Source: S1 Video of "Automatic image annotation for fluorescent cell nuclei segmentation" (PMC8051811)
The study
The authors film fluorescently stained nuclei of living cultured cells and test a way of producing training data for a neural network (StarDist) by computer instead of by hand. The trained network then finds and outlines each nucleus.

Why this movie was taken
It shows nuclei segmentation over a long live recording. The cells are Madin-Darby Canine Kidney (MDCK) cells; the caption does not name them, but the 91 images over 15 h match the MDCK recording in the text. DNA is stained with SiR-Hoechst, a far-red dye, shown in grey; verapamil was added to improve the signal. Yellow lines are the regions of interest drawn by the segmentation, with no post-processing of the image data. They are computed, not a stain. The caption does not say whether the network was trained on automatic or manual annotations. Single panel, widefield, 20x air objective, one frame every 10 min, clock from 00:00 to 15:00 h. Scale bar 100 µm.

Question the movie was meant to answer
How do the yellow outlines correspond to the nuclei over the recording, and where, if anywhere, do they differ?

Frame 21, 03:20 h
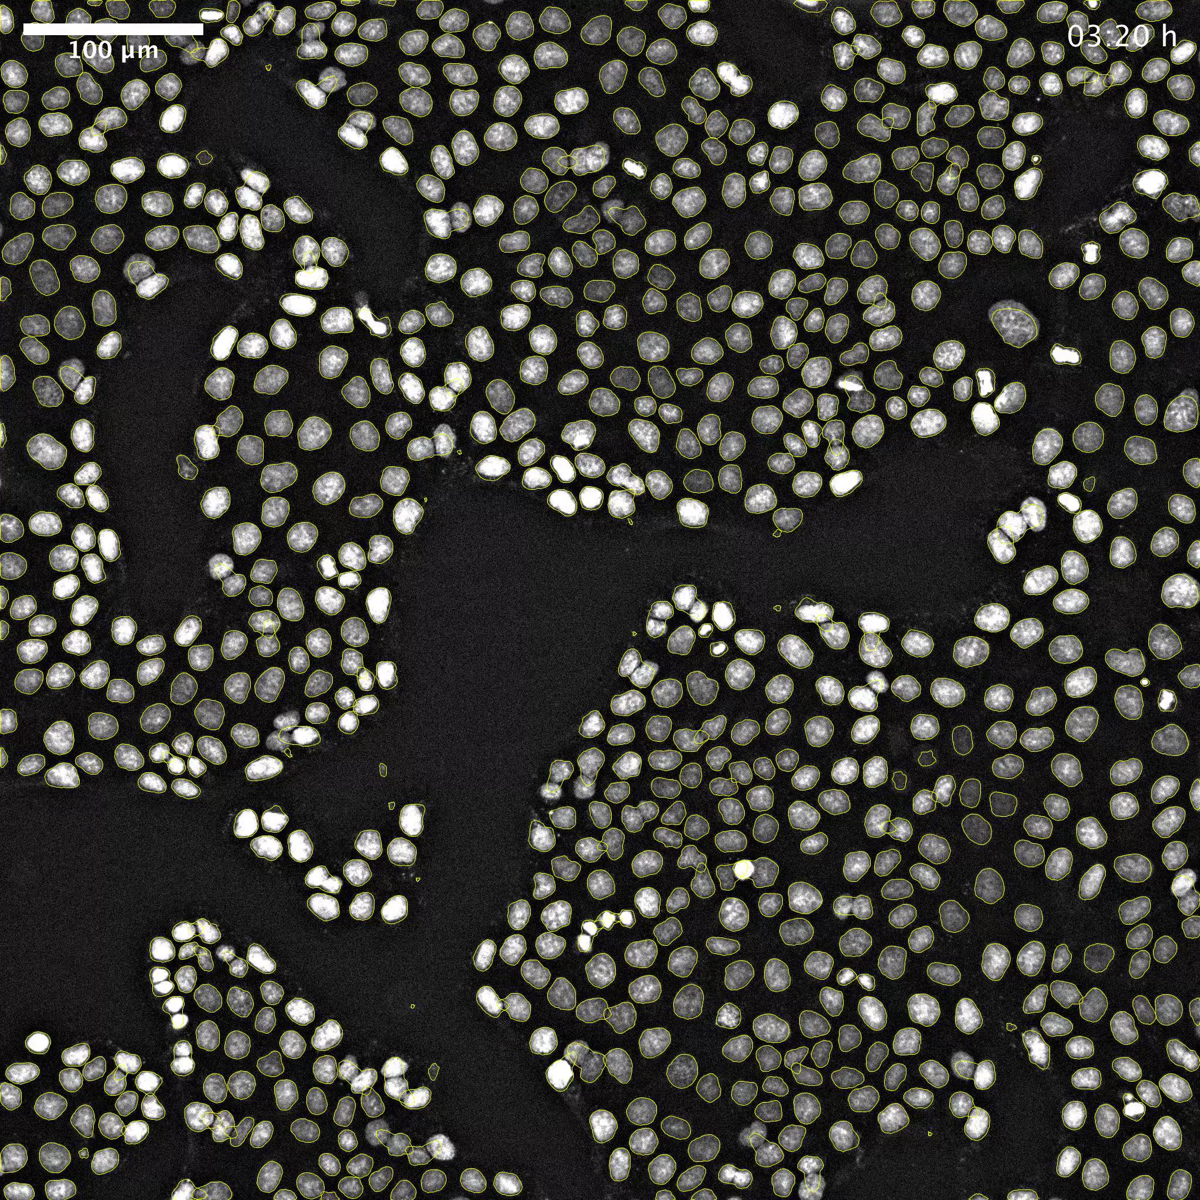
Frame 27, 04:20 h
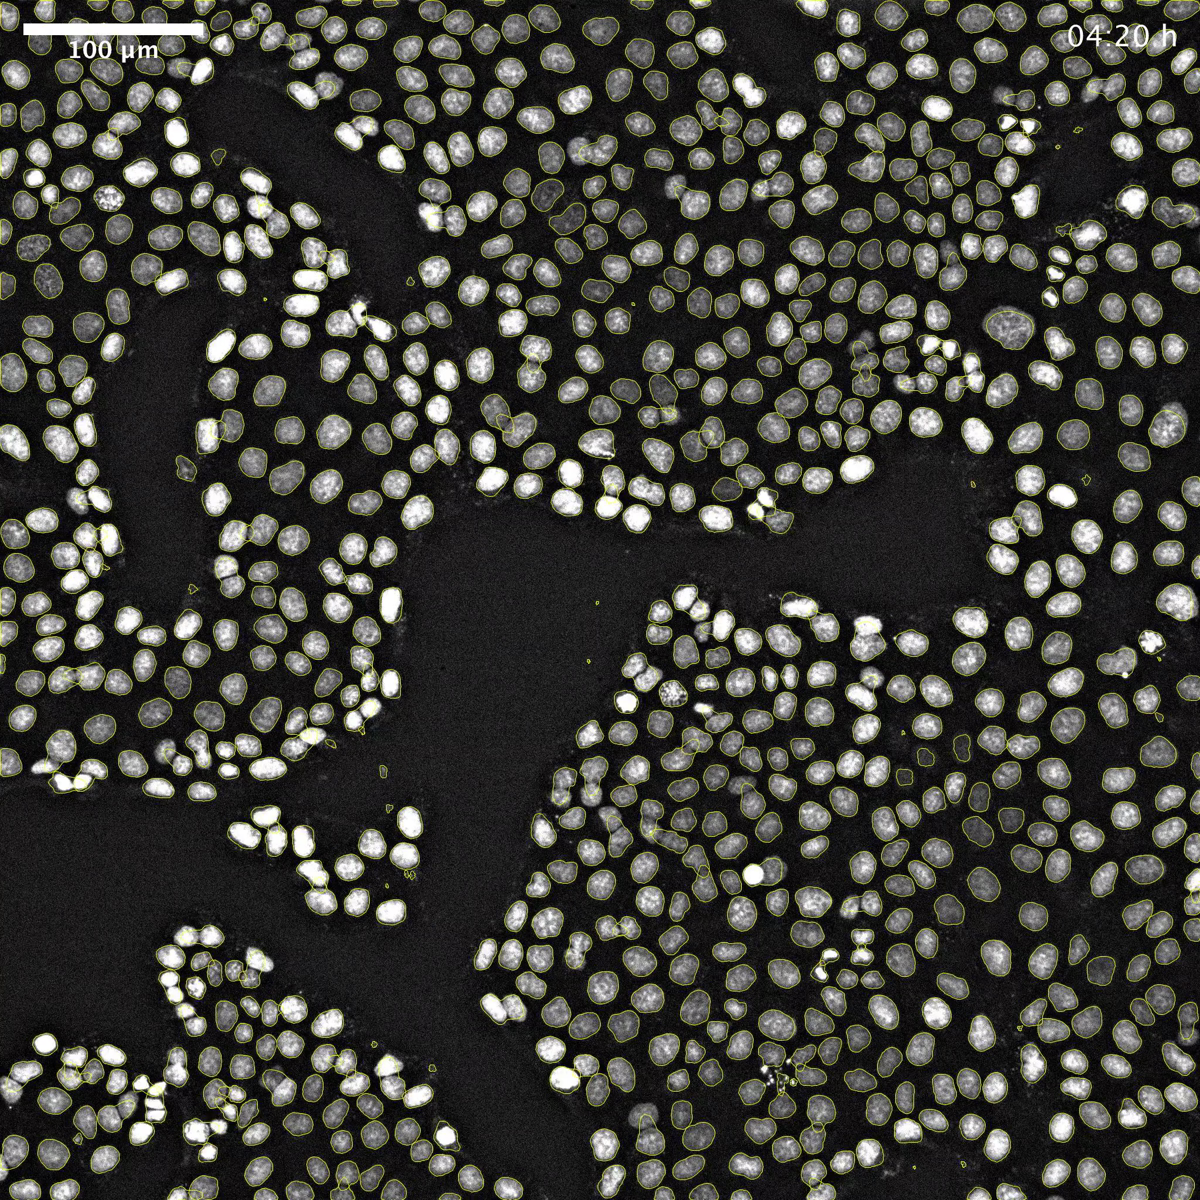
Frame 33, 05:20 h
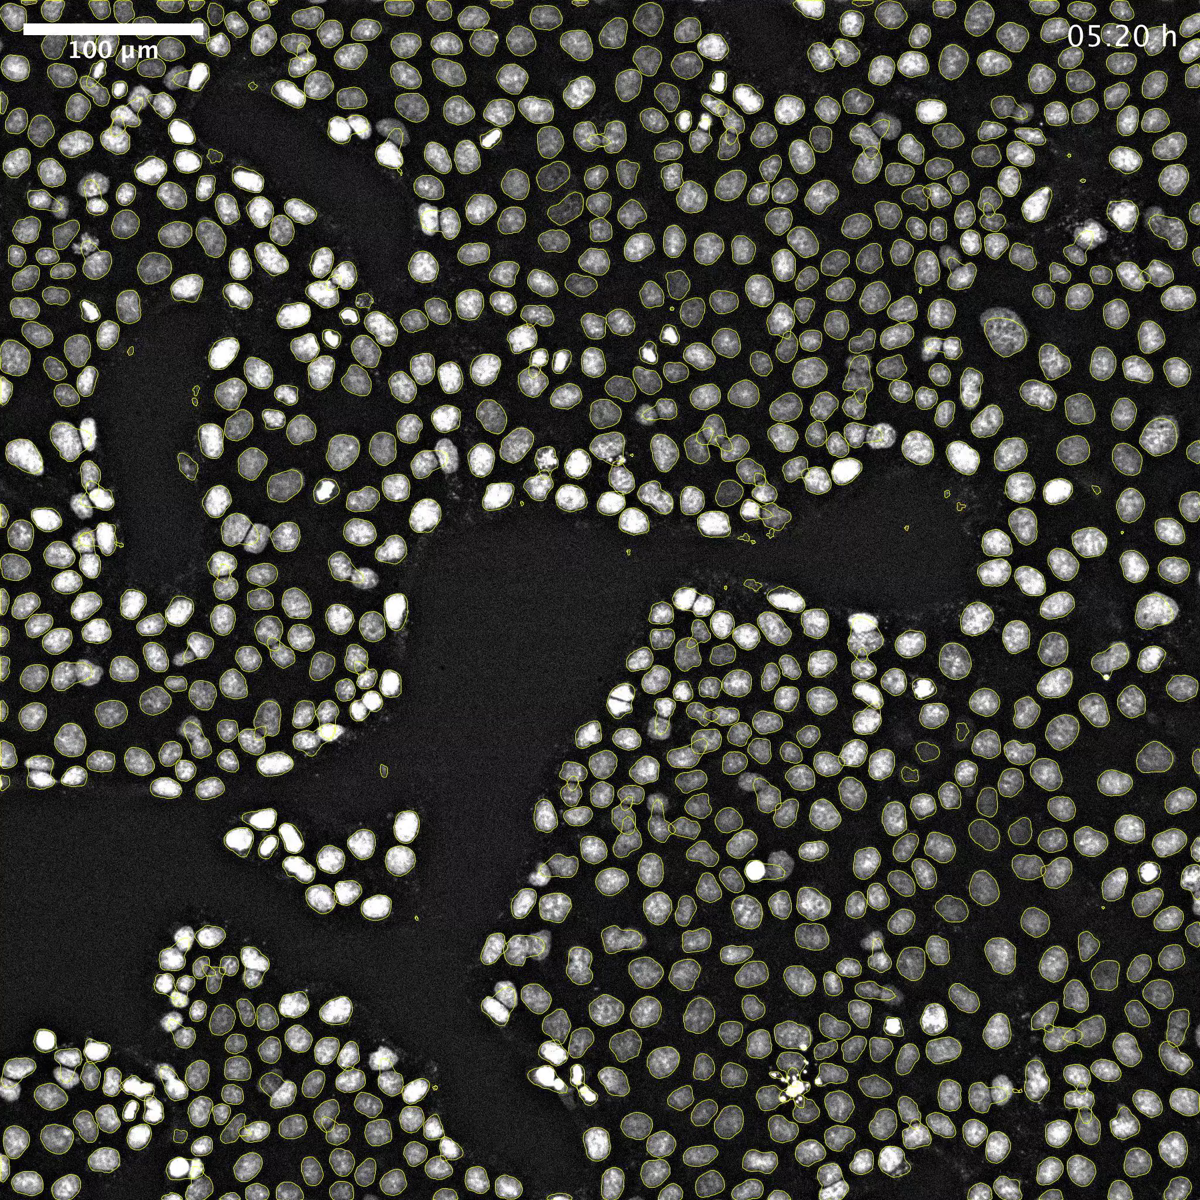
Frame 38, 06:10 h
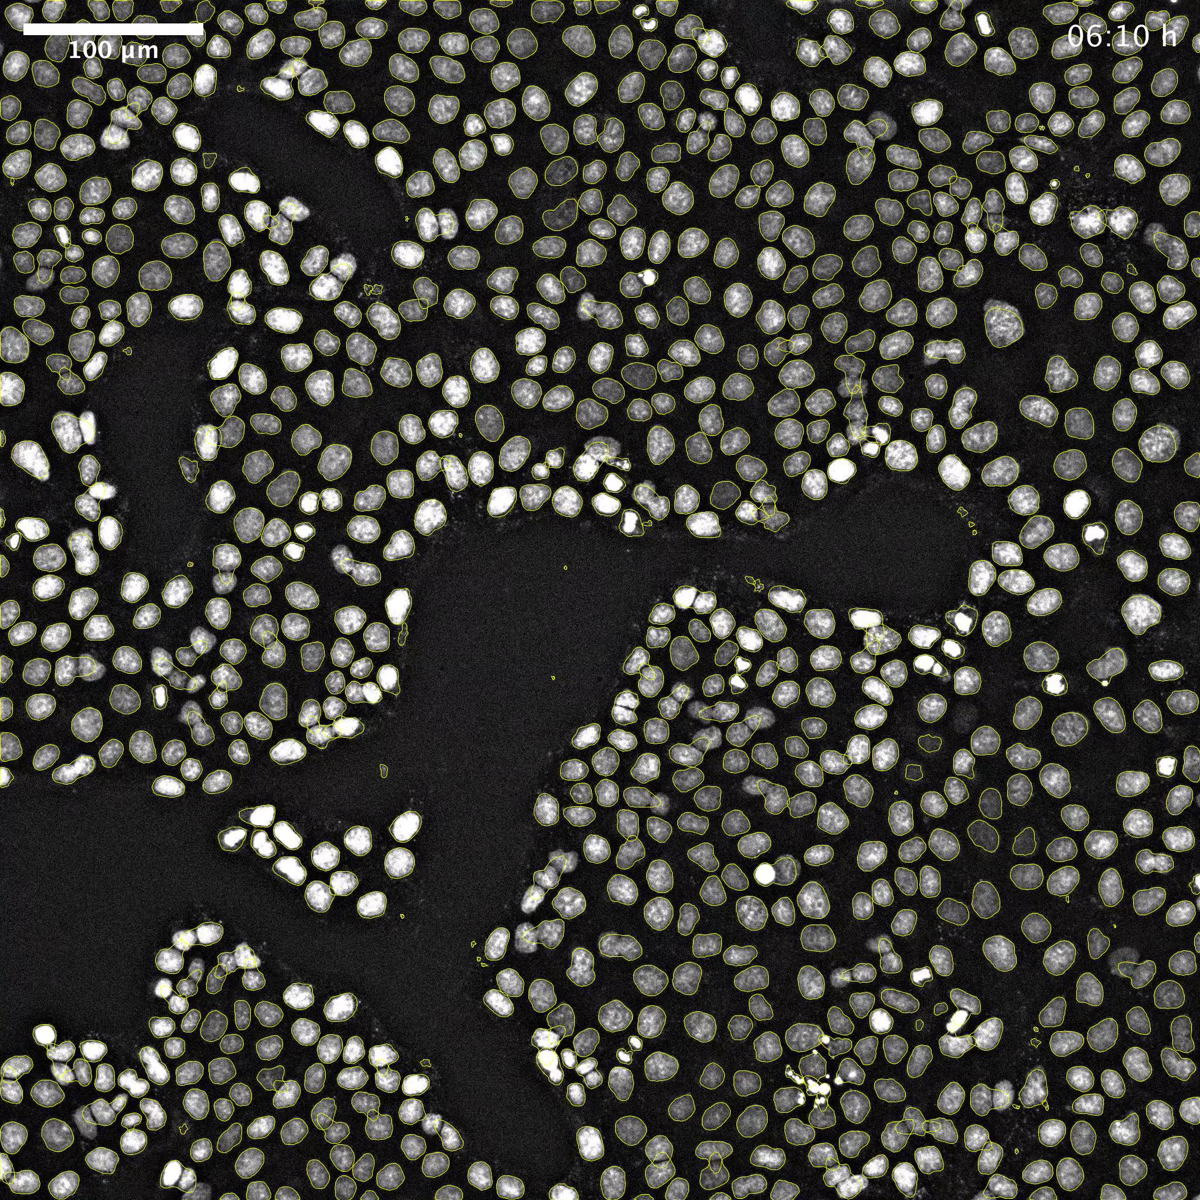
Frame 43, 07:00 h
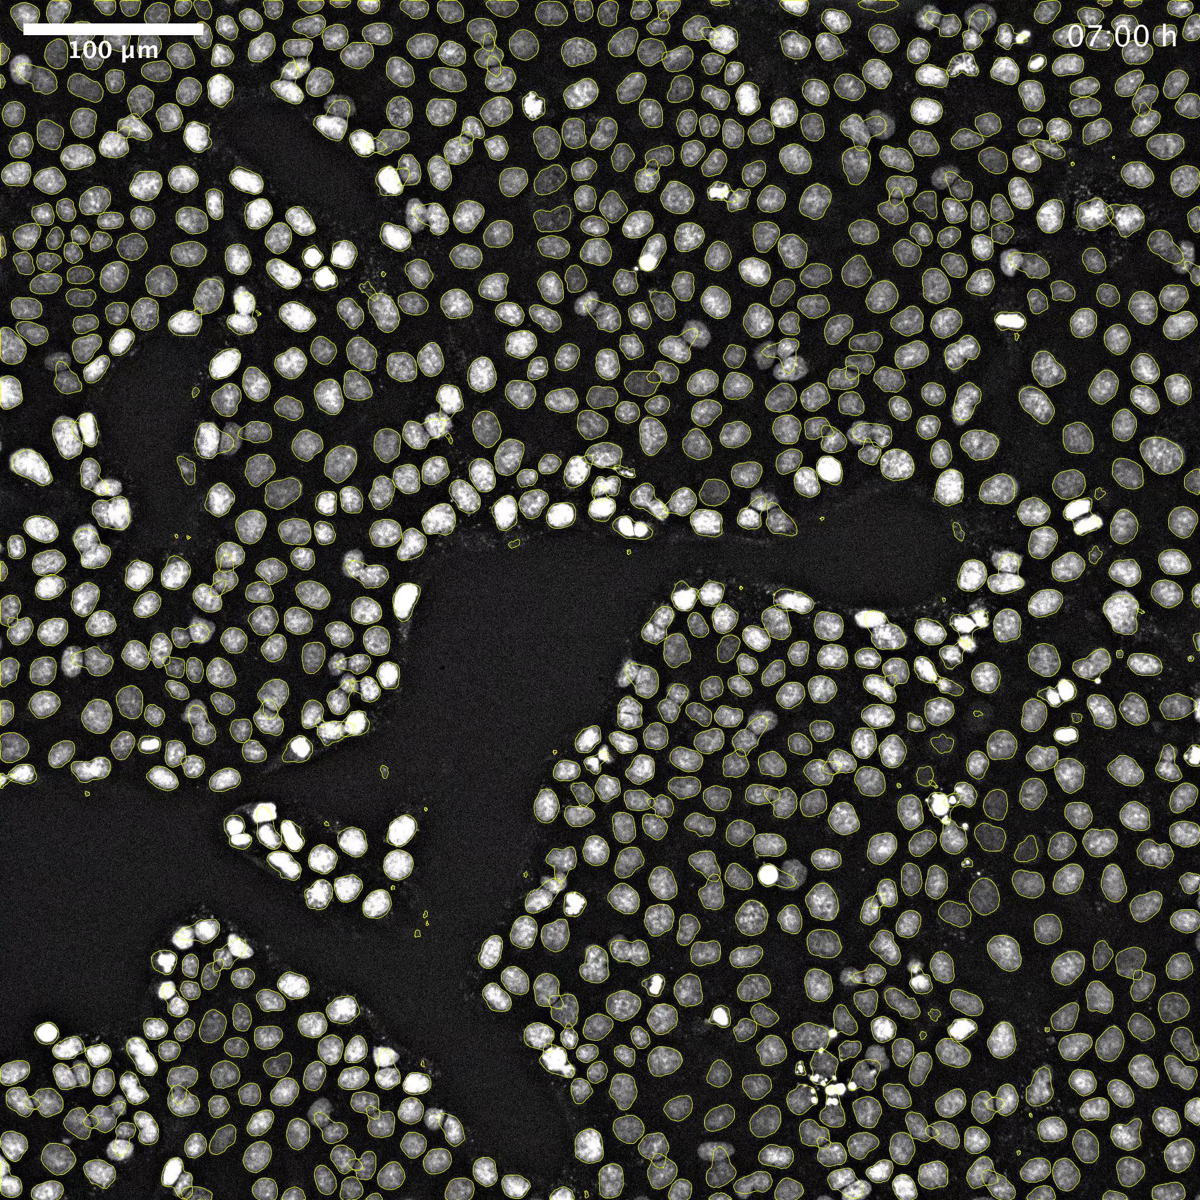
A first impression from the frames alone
A stretched, possibly bridged division figure precedes a long-lived blurred nucleus surrounded by specks at the same place. Seen: a condensed figure at 03:00 is drawn out into a very bright, hazy, dumbbell-like body by 03:20. An irregular bright figure is still there at 03:50-04:20, whereas most anaphases in this culture resolve within a frame or two. From about 05:30 a large, blurred, mottled nucleus with a halo of fine specks lies at nearly the same place, and a similar object is there through 10:40 to 15:00. Inference: this could be an anaphase with a chromatin bridge, leaving a misshapen or tetraploid nucleus with micronuclei. SiR-Hoechst with imaging light is reported to cause anaphase bridges (PMC10509460, cited in the notes), so it may be a dye effect caught in one cell. Continuity across frames is not proven, and a neighbouring dead cell could supply the specks.

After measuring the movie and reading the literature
Dividing nuclei slip back into one
In dye-stained dog kidney cells, one dividing cell pulls its DNA into two bridged masses that about 80 minutes later slide back together into one large nucleus, and 23 of 94 other divisions sampled in the same film also failed to give two separate nuclei; why they fail was not tested.

Three tests the full claim needs cannot be run: a membrane marker for furrow regression, depth for true fusion, and an unstained or histone-tagged control for the dye. The paper's second movie is the same recording, so there is no independent repeat.

What is seen, in one cell: a mother nucleus condenses, and at 03:20 is a bright dumbbell. Two bodies remain touching for about an hour. Then the upper one narrows, runs into the lower one, and by 04:40 one bean-shaped nucleus is left. DNA signal agrees: mother 115-122 units, two bodies 117-122, single nucleus 110-112. The neighbour that might have hidden a lost daughter is unchanged and then divides normally. The large nucleus is followed by eye to about frame 89 without dividing. The stated refutation, two daughters leaving, did not occur.

The micronucleus part is not supported: haze and specks lie beside this nucleus before it divides.

The cell is not alone. In a random sample of detected divisions 14 of 53 failed to give two separate nuclei; a second, non-overlapping sample gave 9 of 41. Together this is 23 of 94, in one recording, scored by eye and unblinded, in its dimmer areas. Eight of these put all visible chromatin in one body. The DNA test was run on the first sample only. In 12 of 14 failures one nucleus or joined pair held more than 0.75 of the mother's signal; two failures did not. Of 39 normal divisions two crossed that line, and the median was 0.46. A simpler version, without re-joining lobes cut by the watershed, gave the bridged class only 0.57.

Cause is open. SiR-DNA with imaging light gives severe anaphase bridges in four human lines (PMC10509460), and chromatin bridges can cause furrow regression and tetraploidy (PMC3343085). Against a light-dose effect, failures are already present in mitoses from frames 1-7 and do not build up later. Giant nuclei at frame 1 show that the line or culture may already produce polyploid cells.

The source paper's searched text, its figures 1, 3, 4, 5, 7 and 8 and the supplements treat dividing nuclei only as segmentation cases. What is left as new is the outcome and its count in MDCK cells: a new case of a known kind, and a caution for long films with this dye and for software that counts divisions.

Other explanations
1) Two normal daughters leave and the blurred nucleus is another cell: rejected by frame-by-frame tracking and conserved signal. 0.03.
2) Upper body died or left focus and the cloud is its debris: for, a faint cloud remains there; against, the lower object rises from 64 to 110 as the upper (56) vanishes, and haze precedes anaphase. 0.06.
3) Two nuclei pressed together in one binucleate cell: not excluded; still failed cytokinesis, so a variant of the best explanation (about 0.3 within it).
4) Upper body hidden under the left neighbour: rejected, its signal is unchanged and it divides normally. 0.01.
5) Intrinsic MDCK polyploidy or poor culture health rather than dye, as cause of the failures: not separable, about 0.5.

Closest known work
Nearest opened: PMC10509460 (not the whole text). Same: SiR-DNA with 640 nm light gives severe anaphase bridges that obstruct segregation and cytokinesis; 12-14% at 5 min intervals. Differs: RPE-1, DLD-1, HeLa, U2OS, confocal; longer intervals reduced the effect; in the parts read, no fate over hours, no re-merged nucleus, no all-to-one division.
PMC3343085 (opened by keyword): chromatin bridges cause furrow regression and tetraploidy in human mammary cells, 4.6-12 h after anaphase, mostly binucleate; some mononucleate tetraploids, explained by binucleate cells dividing. Differs: cause, timing (here about 80 min), direct single-nucleus outcome.
PMC5962532 (opened, a check, no match for bridge, cytokinesis, binucle): SiR-Hoechst causes DNA damage response and G2 arrest (abstract).
PMC11090133 and PMC12217976: abstracts only; late cytokinetic regression, and abandoned cytokinesis after bridges.
Left as new: the fate, in MDCK cells filmed every 10 min, and its count.

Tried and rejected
Giant-cell mitosis at right (frames 19-27) separates normally; speckled mottled nuclei at upper right predate the event. Automatic merge search: 25 hits, mostly watershed re-joins; it missed the focal merge and was used only to find candidates.
Census: 60 then 48 of 150 detected condensations, one scorer, by eye, unblinded. First sample: 7 dropped (9,21,34,47,58 not mitoses or unclear; 39,55 unscorable). Second: 9 failures (R1,R18,R23,R31 all-to-one; R3,R6,R7,R25,R30 bridged or single), 7 dropped as unclear (R11,R29,R34,R37,R43,R45,R47). The detector misses the brightest regions. The focal cell is not in the first-sample failures.
Against my reading: with simple tracking the bridge class had a median ratio of only 0.57 (0.31-1.09), because the watershed cuts dumbbells; re-joining lobes gives 1.00, but #37 and #45 stay at 0.32 and 0.52, and two normals (#17 0.76, #49 0.89) cross the cut. All-to-one #23 has only 0.80. Clear failures are absent among sampled mitoses after about frame 62, so no build-up with light dose. One segmentation script returned nothing and was redone.

